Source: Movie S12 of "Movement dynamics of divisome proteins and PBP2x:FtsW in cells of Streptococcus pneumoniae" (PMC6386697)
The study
The authors tag division and peptidoglycan (cell wall) synthesis proteins in the ovoid bacterium S. pneumoniae, each expressed from its native chromosomal site in an unencapsulated D39 strain, and film live cells by total internal reflection fluorescence microscopy (TIRFm), which lights only a 100-150 nm slice of the sample.

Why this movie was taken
It is one of a set filming several wall-synthesis and division proteins in the same way, for comparison with FtsZ. From its place in the series, the labelled protein is most likely MltG, an endo-lytic transglycosylase of peripheral wall synthesis (strain IU11005); the full caption was not available, and GpsB, a regulator of wall synthesis, is the less likely alternative. No drug treatment is mentioned. One greyscale panel; bright signal is the fluorescent fusion protein. Cells lie on an agarose pad in C+Y medium. The printed clock runs from 0 to 180 s over 181 frames, about one per second. The length of the scale bar is not stated for this movie.

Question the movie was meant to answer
Where is the labelled protein in the cells, and what, if any, movement or change in its signal can be seen over 3 min?

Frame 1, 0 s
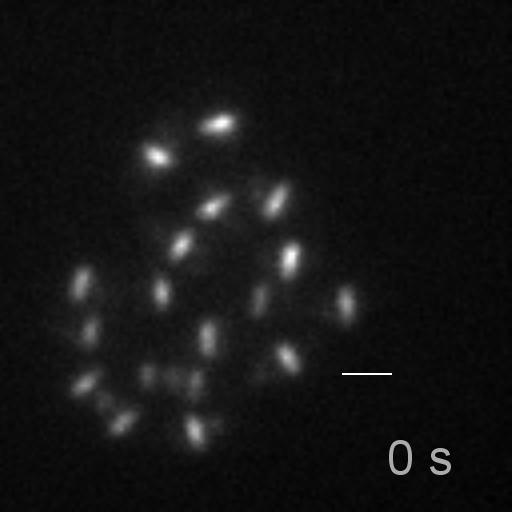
Each pneumococcus is an ovoid cell that grows and divides from a narrow midcell zone. In other work, FtsZ filaments treadmill there and organise two wall-building activities: septal synthesis, which closes the cell, and peripheral synthesis, which elongates it. The labelled protein, most likely MltG, is a membrane-anchored enzyme thought to cut nascent glycan strands during peripheral synthesis. The movie asks whether it stays in this zone, moves around it as FtsZ filaments do, or travels to new division sites.

At the start, most of the protein is concentrated at discrete zones, each a short bar with little signal in the surrounding cell body. The bars are probably the part of a midcell ring pressed close to the glass, lying across the cell's long axis, although cell outlines are not visible. Differences in brightness may reflect division stage, protein amount or distance from the glass.

In the lower part of the colony, two groups show parallel bars with a fainter patch between them. This probably represents late division, with protein at the daughters' equators and less at the old septum, though neighbouring cells could give the same pattern. One frame cannot show movement, and an apparently continuous bar could hide mobile molecules too crowded to resolve.

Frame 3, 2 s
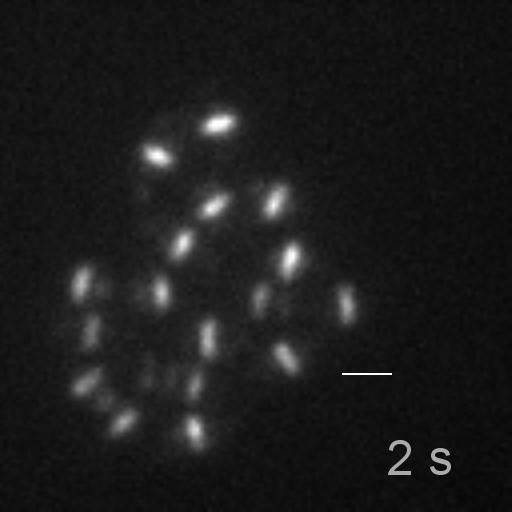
The protein pool at each midcell zone stays put over these 2 s: every bright bar keeps its place and orientation. Small changes in brightness along individual bars are no larger than frame-to-frame flicker, so they do not show molecules moving around the ring. Treadmilling FtsZ filaments, at about 30 nm per second in other work, would travel only about 60 nm in this time, too little to resolve here, so directed motion remains untested.

Beside several zones, faint haze differs from second to second. Near the lowest bar it is present at first and gone by 2 s, while some appears beside the uppermost bar on the colony's left edge. A minor pool of protein is probably diffusing in the membrane outside the zones, although signal this weak is near the noise.

In the lower three-part group, one outer bar and the middle patch have dimmed. Exchange of molecules, bleaching or a slight change in distance from the glass could explain this; whether the signal returns will help separate them.

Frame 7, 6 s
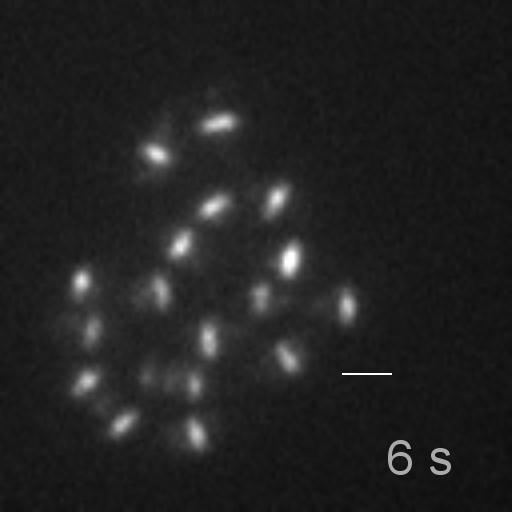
The midcell zones keep their protein in place while the amount and distribution within each zone fluctuate over seconds. Every bar holds its position and orientation through 6 s. The uppermost zone on the colony's left edge, however, shrinks from a long bar to a compact spot within about the last second, and the topmost zone becomes dimmer and more even. No bright region advances steadily along a bar, so these changes look more like molecules exchanging or moving locally than like directed travel, although photon noise and blinking could contribute.

In the lower three-part group, the dimmed outer bar is lowest at 3-5 s and has regained most of its signal by 6 s, though it is still weaker relative to the other outer bar than at the start. That return argues against permanent bleaching alone; exchange, blinking or a shift in distance from the glass remain possible. The background has also doubled without becoming noisier, so it is an even added glow and does not rescale the protein signal.

Haze reappears briefly on different sides of several zones, strengthening the case for a mobile membrane pool around them. Whether that pool feeds the zones is not shown.

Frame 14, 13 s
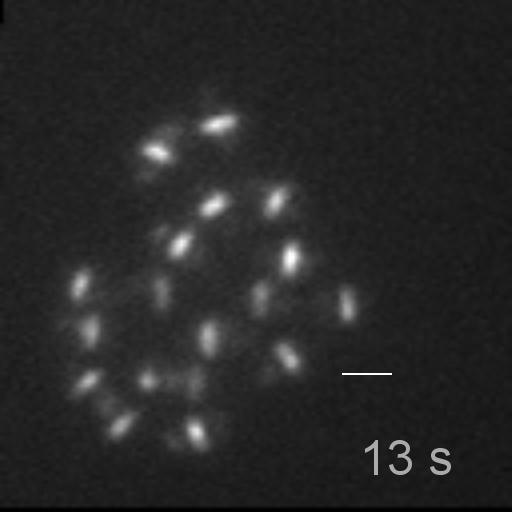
The midcell zones hold their protein in place while individual zones gain and lose signal independently. In the lower three-part group, the right bar fades into a diffuse patch, while the left zone, faint until 12 s, becomes a compact spot by 13 s. Nearby zones change much less, so a colony-wide focus shift or display rescaling cannot explain this. Local exchange or clustering is plausible, but one cell tilting or blinking could look similar, and the spot must last beyond one frame to count as recruitment. The zone left of the colony's centre also dims, through loss, bleaching or a change in height.

Haze flanks one central zone, first mainly on one side, later on the other, as expected for protein diffusing in the membrane of both cell halves. FtsZ filaments, at the speed quoted earlier, would cover about 200 nm in these 7 s, yet no bright region advances steadily along a bar; crowding could still hide such motion.

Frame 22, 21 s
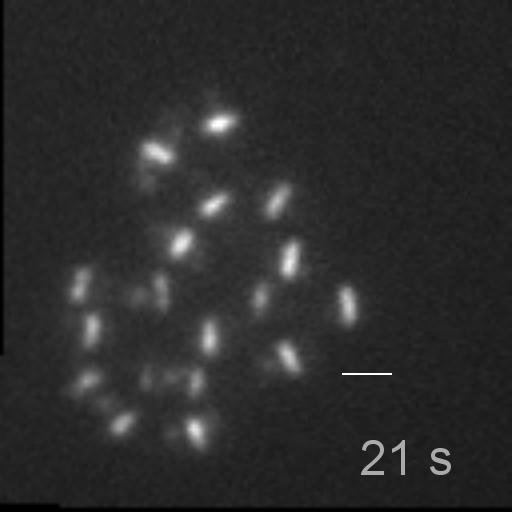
The midcell zones keep their protein in place while their weaker parts turn over or flicker. In the lower three-part group, the compact spot in the left zone has lost its intensity by 14 s and leaves a weaker, variable patch, so it was not lasting recruitment. The right zone almost disappears at 16 s, then is strong again at 17 s. Both neighbours in the group brighten in that same second, by about a third or more, and nearly every zone in the colony rises slightly. A small change in illumination or in the cells' distance from the glass therefore probably accounts for part of this recovery, and it is weak evidence for exchange. The middle patch shows no clear transfer to either side.

Beside the dim zone left of the colony's centre, a patch appears at 17 s, fades, and returns in nearly the same place at 21 s. This could be mobile membrane protein pausing there or a second, weakly occupied site. FtsZ filaments, at the quoted speed, would cover about 240 nm in this interval, yet no bright region advances steadily along a bar.

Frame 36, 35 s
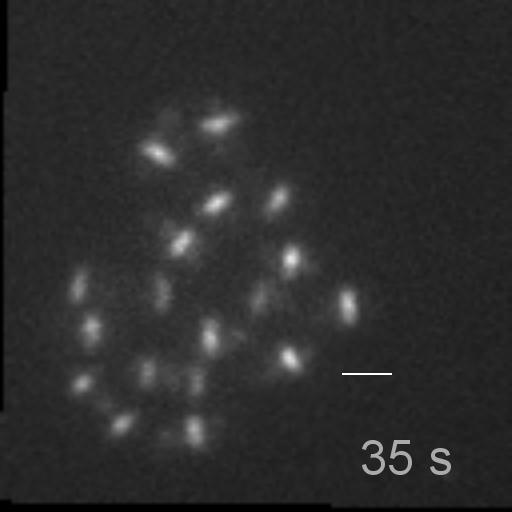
The midcell zones keep their protein in place for another 14 s, while the amount within each zone rises and falls independently. The topmost zone is brightest around 25-26 s, has lost about a quarter of its signal by 29 s, then dims further and evens out by 35 s. Over the last 2 s, a zone on the colony's right side shortens from a bar to a spot. Local exchange or clustering could do this, as could blinking or a small change in height.

In the lower three-part group, the left zone is stronger from about 30 s and holds that level from 33 to 35 s, outlasting its earlier one-second flash, while the right zone stays about level apart from flicker after weakening earlier. This may be net recruitment at one daughter's equator, but nothing visibly crosses between the two.

The patch beside the dim zone left of centre flickers, spreads and is gone by 35 s, favouring transient membrane protein over a second stable site. At the quoted speed, FtsZ filaments would travel about 420 nm, yet no bright region advances steadily along a bar.

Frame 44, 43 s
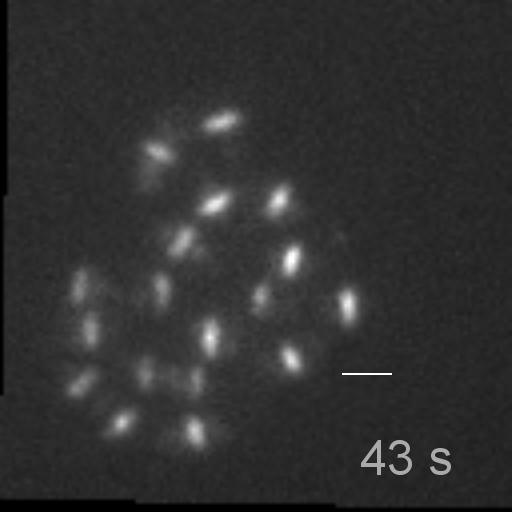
The midcell zones still hold their protein in place, while a mobile minority, probably diffusing in the membrane, keeps appearing beside them. The clearest case is the zone just left of the topmost one: haze lies on one side at 38-39 s, looks like a compact patch there at 40 s, is gone by 42 s, and appears on the opposite side at 43 s. Protein may be exploring both cell halves, but nothing is seen crossing the zone, so different molecules could be involved.

Protein within zones also rearranges. The rightmost zone resolves into two spots around 38-40 s, then looks like one bar by 43 s, as transient clustering or blinking could produce. The right-side zone that had shortened to a spot is a bar again, so that change was temporary. In the lower three-part group, the left zone has held its higher level since 33 s and nearly matches the right, although it began clearly weaker, which strengthens the case for net recruitment at that daughter's equator. No bright region advances steadily along a bar.

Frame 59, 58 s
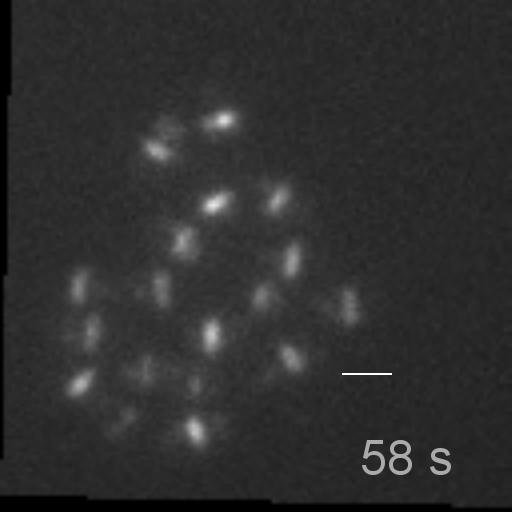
The midcell zones stay where they were for another 15 s, but most now lose protein signal, and some lose far more than others. Loss of about a tenth in many zones looks like photobleaching common to the colony. The zone at the colony's lower left edge, between the three-part group and the lowest bar, loses over half: still compact at 48 s, it breaks into diffuse patches by 53 s and is faint at 56-58 s. The rightmost zone loses about 40% from about 48 s and looks beaded at 58 s. Meanwhile the zone just above the fading one is about a quarter brighter. Net dissociation or a tilting cell could explain the excess losses; recovery would argue against bleaching alone.

In both groups with paired bars, the patch between them now barely stands above the signal around it, so the presumed old septa are losing their distinct band while the daughters' equators keep theirs.

Beside the zone left of the topmost one, haze has switched sides again by 56 s, consistent with membrane-diffusing protein sampling both cell halves. FtsZ filaments would travel about 450 nm at the quoted speed, yet no bright region advances steadily along a bar.

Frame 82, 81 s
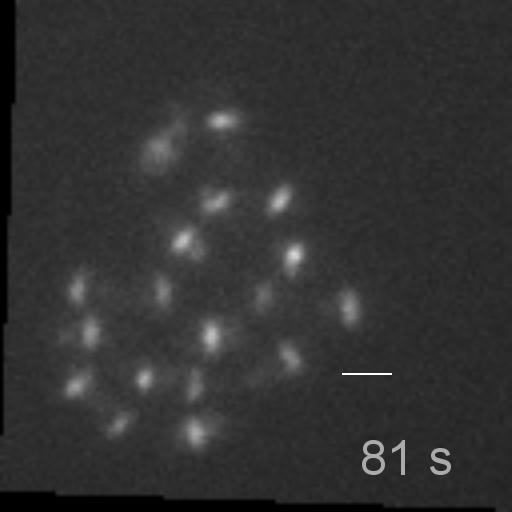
Some midcell zones regain protein at sites they had nearly lost. The zone at the colony's lower left edge, faint at 58 s, is a short bar by 62 s, dims at 64-66 s, and is a bar again from 70 s to 81 s. The outer zones of the three-part group are also clearer bars by 73 s, and the rightmost zone recovers briefly around 72 s. Bleaching alone cannot explain these returns; replenishment from membrane or deeper protein is plausible, but blinking or tilting remains possible. Other zones keep falling: the one below the topmost pair drops by about 40% between 60 and 70 s and does not recover.

The zones are not strictly fixed. The two bars of the lower-left pair have moved about 6% farther apart since the start, without reversing, as growing daughters would push their equators apart.

Protein also spreads out: the zone left of the topmost one, still a bar at 77 s, is a broad haze at 81 s. Protein may have left the ring, though a height change could also blur it.

The patch left of the dim zone returns at 66-70 s near its earlier place. FtsZ filaments would travel about 690 nm at the quoted speed, yet no bright region advances steadily along a bar.

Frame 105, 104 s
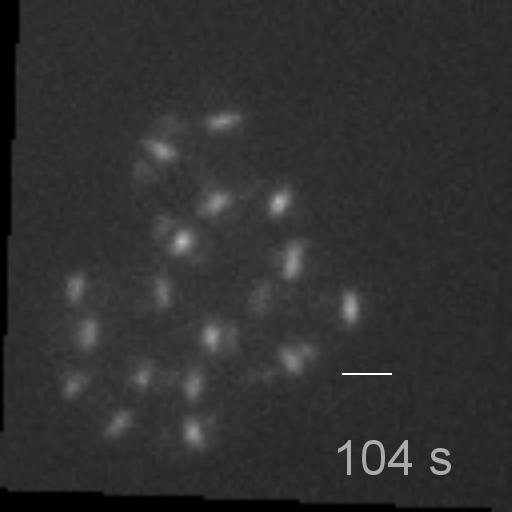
The midcell zones keep re-forming where they were, so a site that loses its sharp band has not lost its ability to hold protein. The zone left of the topmost one regains part of its band by 83-85 s, turns patchy again around 90-93 s, flickers between band and haze through 102 s, and is a clear bar at 104 s with haze on both sides. Recapture of membrane-diffusing protein would explain this, but so would that cell repeatedly settling back against the glass.

Protein within a zone also redistributes. The zone on the colony's right side is a compact, bright spot at 92 s and again at 96-98 s, with a longer, dimmer bar between, and by 100 s it has split into two weak spots along the ring, as if a transient cluster had dispersed, although blinking could mimic this. In the three-part group, the left zone spreads and fades around 89-92 s, then partly refocuses by 104 s, with no visible transfer to the right zone. Total signal in the zones falls by about a tenth, as continued bleaching would produce.

FtsZ filaments would travel about 690 nm at the quoted speed, yet no bright region advances steadily along a bar.

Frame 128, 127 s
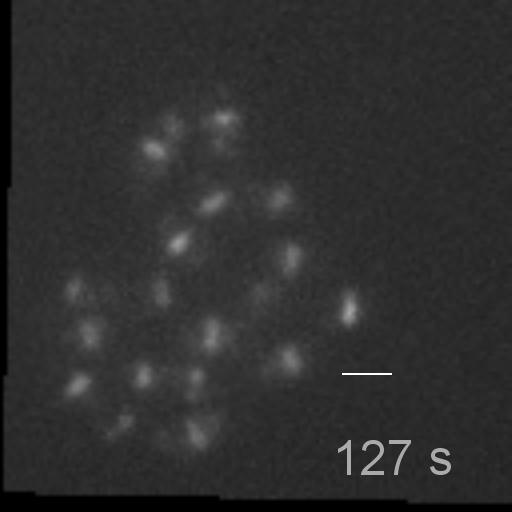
The midcell zones go on losing and regaining protein signal independently, each at its own site. In the three-part group, the right zone is nearly lost at 112-114 s and is a bar again by 116 s, while the left fades at 119 s and is compact by 124-127 s. Both are strong at 116 s and weak at 123 s, so the pair does not behave like one pool shuttling between daughters. Each probably exchanges with its own surrounding membrane pool, though blinking or tilting could contribute. The patch between them no longer forms a distinct peak, and the left zone, once much the weaker, now matches the right while most other zones have faded: the daughters' equators are gaining share as the presumed old septum loses its band.

The membrane pool remains mobile. Around the colony's lower right zone, haze lies on one side at 104 s and mainly on the other at 119-120 s. The topmost zone has haze on one side at 118 s, weakens by 123 s, refocuses at 125-126 s and has a patch on that side again at 127 s, so protein seems to leave the ring and return within seconds, although a height change could look similar.

The lower-left-edge zone breaks up again by 127 s. Still no bright region advances steadily along a bar.

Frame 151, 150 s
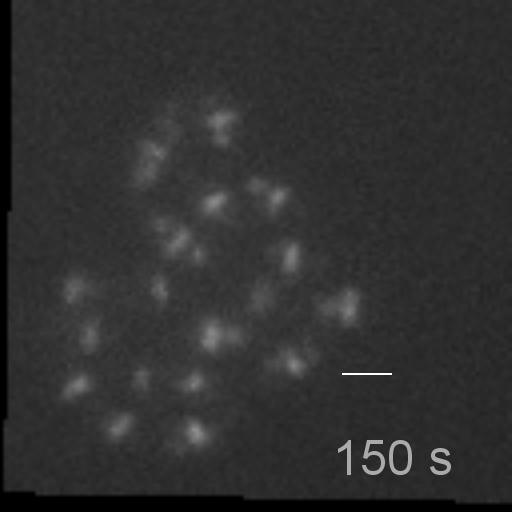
The midcell zones keep re-forming bands at their sites, but a growing fraction of the protein lies in the neighbouring membrane. Signal beside the zones, compared with signal in them, has risen steadily from about 45% to nearly 70%, because bands fade faster than flanks. Either protein is leaving the rings, or retained molecules bleach while mobile ones are replaced from unlit membrane.

The colony's lower right zone shows the local process best: at 135 s a compact patch sits on one side, by 138-142 s protein is smeared around a weakened band, and by 144-147 s the band has re-formed at the original site. Release and recapture of membrane-diffusing protein would produce this, though that cell lifting and resettling could contribute.

At 150 s the rightmost zone gains a patch toward the colony interior and several others have side patches, while the lower-left-edge zone is compact again. This contrast argues against general defocus. Weak signal flickers beside the zone left of centre, too close to noise to show a pause.

In the three-part group, the left zone is strong from 132 to 141 s and mostly faint from 146 to 150 s without a matching rise on the right, consistent with separate pools. No bright region travels steadily along a bar, although FtsZ could cover about 690 nm.

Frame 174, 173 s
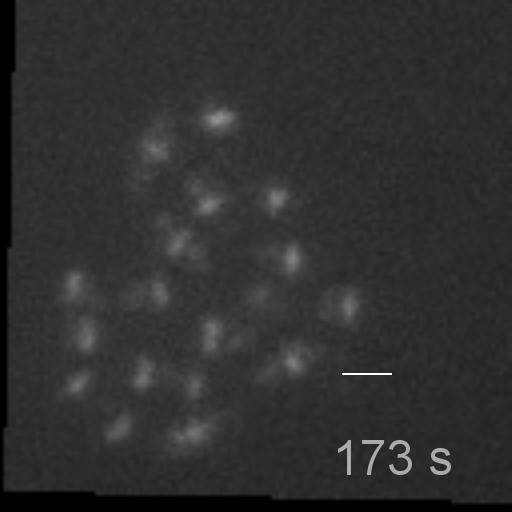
Individual side patches come and go while the midcell zones hold or recapture their protein. The rightmost zone has lost its interior patch by 152-154 s and keeps its bar, while the topmost zone is a cleaner bar at 173 s. Across the colony, however, the share of protein beside the zones does not fall back, so the spread into neighbouring membrane is lasting on average even though each patch is brief.

Elsewhere, protein lingers for several seconds beside a zone. On the colony's left edge, second zone from the top, a patch flickers on the outer side from 154 to 161 s while the band is weak; by 171-173 s one strong bar remains. Recapture is plausible, though tilting could contribute.

In the three-part group, the left zone is nearly lost at 154-156 s while the right is a bright spot, and has returned by 158 s. The right is then weak at 161-168 s while the left persists, and both are bars at 169-172 s. Single exchanges between them would look similar for a moment, but over the whole interval they do not alternate, supporting separate pools. FtsZ could travel about 690 nm, yet no bright region advances steadily along a bar.

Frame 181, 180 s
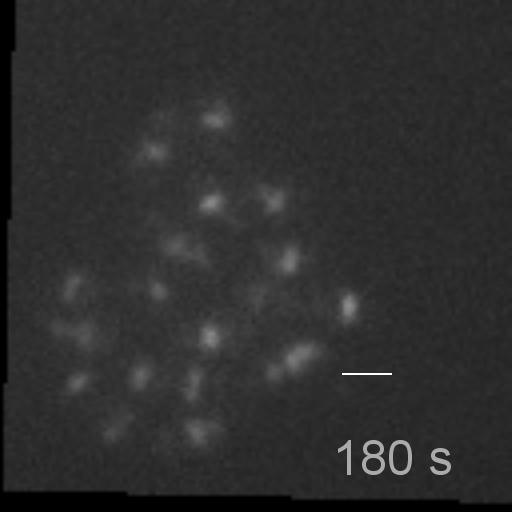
The midcell zones end the movie still occupied, with protein spreading beside them and refocusing within seconds. At the colony's lower right zone, protein lies mainly on one side at 175 s and on the other at 178 s, refocuses at 179 s, then is smeared through the band at 180 s, probably along the cell's long axis. The rightmost zone gains an interior patch at 179 s and loses it a second later, keeping its bar. On the left edge, the second zone from the top has an outer patch at 175 s and again at 180 s.

Over 3 min, two slower changes stand out. The bars of the lower-left pair have separated by about 10%, against about 3% for the colony as a whole, as elongating daughters would. And the patches between paired bars have lost their peaks, while the three-part group's outer zones faded less than the rest, the left hardly at all. In other work, wall-synthesis enzymes move from septum to new equators late in division (PMC8687745).

Most other dimming is shared and probably bleaching. I see no steady advance like FtsZ treadmilling, but the FtsZ movie of the same study shows it clearly in only a few rings, so crowding could hide it here. The pattern fits MltG but does not identify it.

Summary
The pneumococcus concentrates the labelled protein, probably the membrane-anchored enzyme MltG (now also called MpgA, PMC8687745), at midcell, where in other work FtsZ organises wall synthesis. At 0 s the protein forms short bars, probably ring segments against the glass, and two groups have fainter patches between paired bars, suggesting late division. Three things then happen at different speeds. Within seconds, each zone fluctuates largely on its own: the lower-left-edge zone nearly disappears at 58 s and returns by 62 s, haze switches sides around the zone left of the topmost one at 38-43 s, and protein spreads and refocuses at the lower right zone at 135-147 s and 175-180 s. Release and recapture from a diffusing membrane pool is the simplest reading; blinking and tilting remain possible. Over minutes, the patches at the presumed old septa lose their peaks by about 100 s, the left equator of the three-part group holds its signal while the colony fades, and the lower-left pair of bars separates by about 10%, as growing daughters would. Throughout, total zone signal falls to about 43%, similarly in most zones, probably mainly through bleaching.

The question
The movie answers this partly. Location is clear at the level of zones: the protein is enriched at lasting, probably midcell, sites from 0 to 180 s, although cell outlines and protein identity are not shown. Zones shift only by small amounts, consistent in part with colony growth, and no new site is founded. Signal clearly changes: zones weaken and recover (58-81 s), and protein appears beside them (13, 127 and 180 s), suggesting a mobile fraction, probably diffusing. Brightness patterns along a bar fade within about 4 s, faster than in the FtsZ movie of this study, so they look like local exchange. I saw no steady advance along a bar, although FtsZ at about 30 nm per second (PMC12214887) could travel several micrometres in 3 min. That absence is weak evidence: in other work, crowded septal and mature equatorial rings hide FtsZ-linked movement in this kind of imaging (PMC8687745), and the same test finds it in only a few rings of the FtsZ movie.

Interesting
First, the protein seems to be changing sites late in division: the septal patches in both groups lose their peaks between 40 and 100 s, while the left equator of the three-part group roughly doubles its share of the colony's signal. This matches the septum-to-equator move of wall-synthesis enzymes in other work (PMC8687745), but no transfer is seen and a small septal pool could bleach without replacement. Confidence is low to moderate; longer, dimmer imaging with a septal marker and cell outlines would test this.

Second, bands fade to about 43% while the membrane beside them keeps about 64%, a steady trend. Retained molecules may bleach while mobile ones arrive from membrane outside the illuminated slice, or protein may leave the rings. Confidence is moderate for the trend, low for the cause, since cells may also lift. Varying laser dose, photobleaching recovery and single-molecule tracking would separate retention from exchange.

Third, a patch recurs on the same side of the zone left of centre at 17-21 and 66-70 s. It could be a weak binding site, perhaps a future equator, or a place where diffusing protein pauses by chance. Confidence is low, because that side faces the nearest neighbouring cell; co-imaging FtsZ or MapZ through a division cycle would test this.

